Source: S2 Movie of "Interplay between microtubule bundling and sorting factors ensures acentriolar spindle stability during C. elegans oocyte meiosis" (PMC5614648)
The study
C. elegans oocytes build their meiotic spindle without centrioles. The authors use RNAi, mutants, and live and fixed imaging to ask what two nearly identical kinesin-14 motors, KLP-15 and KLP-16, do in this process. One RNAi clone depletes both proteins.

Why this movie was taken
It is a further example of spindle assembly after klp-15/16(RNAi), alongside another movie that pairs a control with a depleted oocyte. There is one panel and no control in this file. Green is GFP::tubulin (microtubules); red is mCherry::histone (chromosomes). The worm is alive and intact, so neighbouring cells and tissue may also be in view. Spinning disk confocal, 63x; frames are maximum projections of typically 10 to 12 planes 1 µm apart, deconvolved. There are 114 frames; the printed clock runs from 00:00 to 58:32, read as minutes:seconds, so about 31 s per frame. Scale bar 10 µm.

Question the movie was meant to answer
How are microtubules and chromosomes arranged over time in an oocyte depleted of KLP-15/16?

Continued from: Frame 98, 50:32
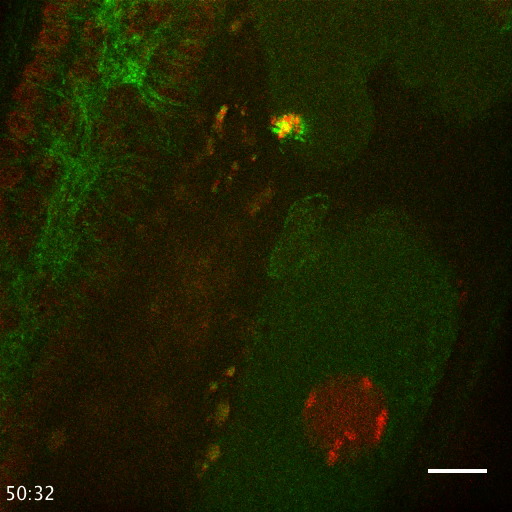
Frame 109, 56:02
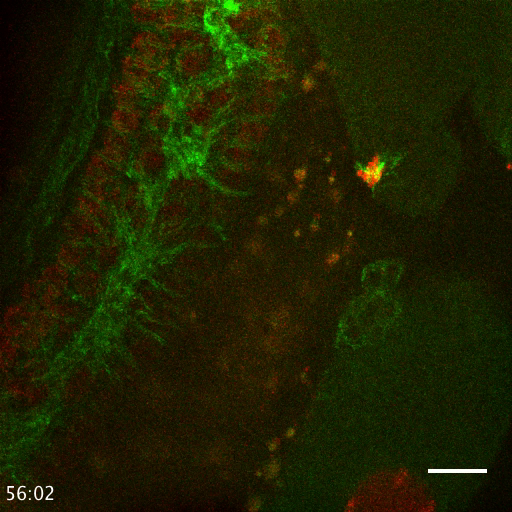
The oocyte's array has kept its one-sided polarity, but it is still not bipolar. From 51:32 to 56:02 GFP::tubulin tufts stay mostly on the side facing the cell interior, while the chromosomes sit nearest the cell edge. The tissue shifts back and forth by up to 9 µm between frames in this time, so smearing alone is unlikely to explain it. By 56:02 the histone bodies are packed into about 5 to 6 µm, with little tubulin on their outer side, and a few thin bundles reach 3 to 5 µm inward. The area filled by GFP::tubulin shrinks again, from about 29 to 21 µm².

Microtubules are probably being lost around the chromosomes while others are bundled on one side, perhaps by anaphase crosslinkers. Chromosomes pressed against the cortex with a one-sided array could also give this look. Only one chromosome set is visible, at an age when controls have usually finished or nearly finished meiosis II. Other klp-15/16(RNAi) oocytes in this study do part their chromosomes into two or three groups, but segregation failed in 60% of klp-15/16 null oocytes elsewhere (PMC7328010), so failure here would not be exceptional.

The next oocyte's nucleus still holds soluble histone. In the less mature germline, microtubules run from a dense central core, probably the rachis, out between the nuclei.

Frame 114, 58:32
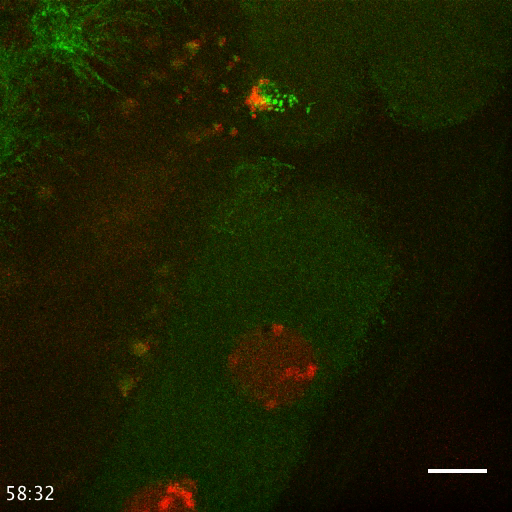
The oocyte ends the recording, about 55 min after ovulation, with one chromosome mass and no bipolar spindle. Through 58:02 its histone bodies stay packed into about 5 to 6 µm near the cell edge. Short GFP::tubulin tufts splay from the inner side and flanks, so the one-sided polarity lasts but does not sharpen into an axis. Some microtubules are therefore bundled locally without KLP-15/16, probably by other crosslinkers, but visible segregation into two sets never follows.

The cell also keeps its waist and rounded trailing bulge, with the chromosomes on the bulge's side, so it has probably never cleared the spermathecal outlet. An occupied spermatheca would block the next ovulation.

At 58:32 tubulin appears as rows of dots reaching about 8 µm inward. The array has moved more than 20 µm with the tissue and nearby granules show offset markers, so the dots are probably repeated images of the tufts rather than fragmenting microtubules.

The next oocyte's nucleus moves even farther, about 30 µm, so the worm or gonad probably contracted. Its envelope is still intact, with bivalents near the rim, and this shift brings part of a third oocyte's histone-bright nucleus into view behind it, so neither has begun visible maturation.

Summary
A *C. elegans* oocyte must organise microtubules around its bivalents without centrosomes. KLP-15/16, as kinesin-14s, probably help by crosslinking and sorting them. Here the depleted oocyte has apparently just lost its nuclear envelope at 00:00. Its bivalents gather from about 14 to 7–8 µm within 80 s, and tubulin accumulates as a cloud without the bundled cage seen in the study's control. Ovulation carries the cell into the probable spermatheca by 03:32. Its diffuse array stretches to about 15 µm by 18:02, then draws in to 10–11 µm by 24:32. It stays a rounded mass until about 40:00, then its tubulin area falls from about 50 to 28 µm² by 46:32 and about 20 µm² by the end. From about 47:32 microtubule tufts build on its inner side with chromosomes near the cell edge, ending with one visible chromosome mass. The cell keeps a waist and trailing bulge, so it probably never clears the spermathecal outlet. A neighbouring embryo divides with bipolar centrosomal spindles (15:32, 40:02); whether it is depleted is unknown, but another depleted embryo in the study also divides.

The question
The movie answers partly. Microtubules assemble around the bivalents and hold them together, but stay a disordered array without two stable poles. Bivalents sit at mixed angles, sometimes in brief parallel rows, and never form a lasting plate. The 24:32, 36:02 and 43:02 frames show this best. Late on, one-sided tufts appear, but no two chromosome sets visibly separate. The extra bodies at 32:32–33:02 and the dots at 58:32 are probably repeated images from movement. Nucleation and chromosome association therefore seem to need little KLP-15/16, whereas bundling and sorting need more, in line with weak cages and uncoalesced poles in null oocytes (PMC7328010). Failed segregation is not the only outcome: other depleted oocytes in the study part their chromosomes, and 60% of nulls fail. This is one oocyte, with no control or depletion measure in its file, and drift, rotation and 1 µm sections could hide small separations.

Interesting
1. The array shrinks by about half from 40:00, then becomes one-sided about 44–46 min after ovulation. Anaphase regulation may have begun, letting SPD-1 bundle microtubules, as reported when KLP-15/16 are missing (PMC6136686). The shrinkage and polarity are clear; this cause is a guess. Imaging SPD-1 with a separase or AIR-2 reporter in oocytes that segregate and in those that fail would test it.

2. The bivalents end up in a tight clump within 3 min, whereas control bivalents stay looser inside a bundled shell 11–12 µm wide. An unbundled cage may collapse onto the chromosomes, or early microtubules may pull them in. The clumping is clear, its cause unknown. Imaging a nuclear envelope marker and comparing tubulin depletion with controls, at shorter intervals, would separate these.

3. The next oocyte keeps an intact nucleus throughout, although hermaphrodites with sperm usually ovulate about every 20–25 min per gonad arm. The previous cell still probably plugs the spermatheca, over 50 min after entering it; mounting or anaesthesia could slow both the exit and the next maturation, and the RNAi is a less likely cause. The pause and the waist are clear, the cause is not. Timing spermathecal exit and ovulation in control RNAi worms, mounted identically and freely moving, would test this; it also cautions against judging the spindle's timing too strictly.

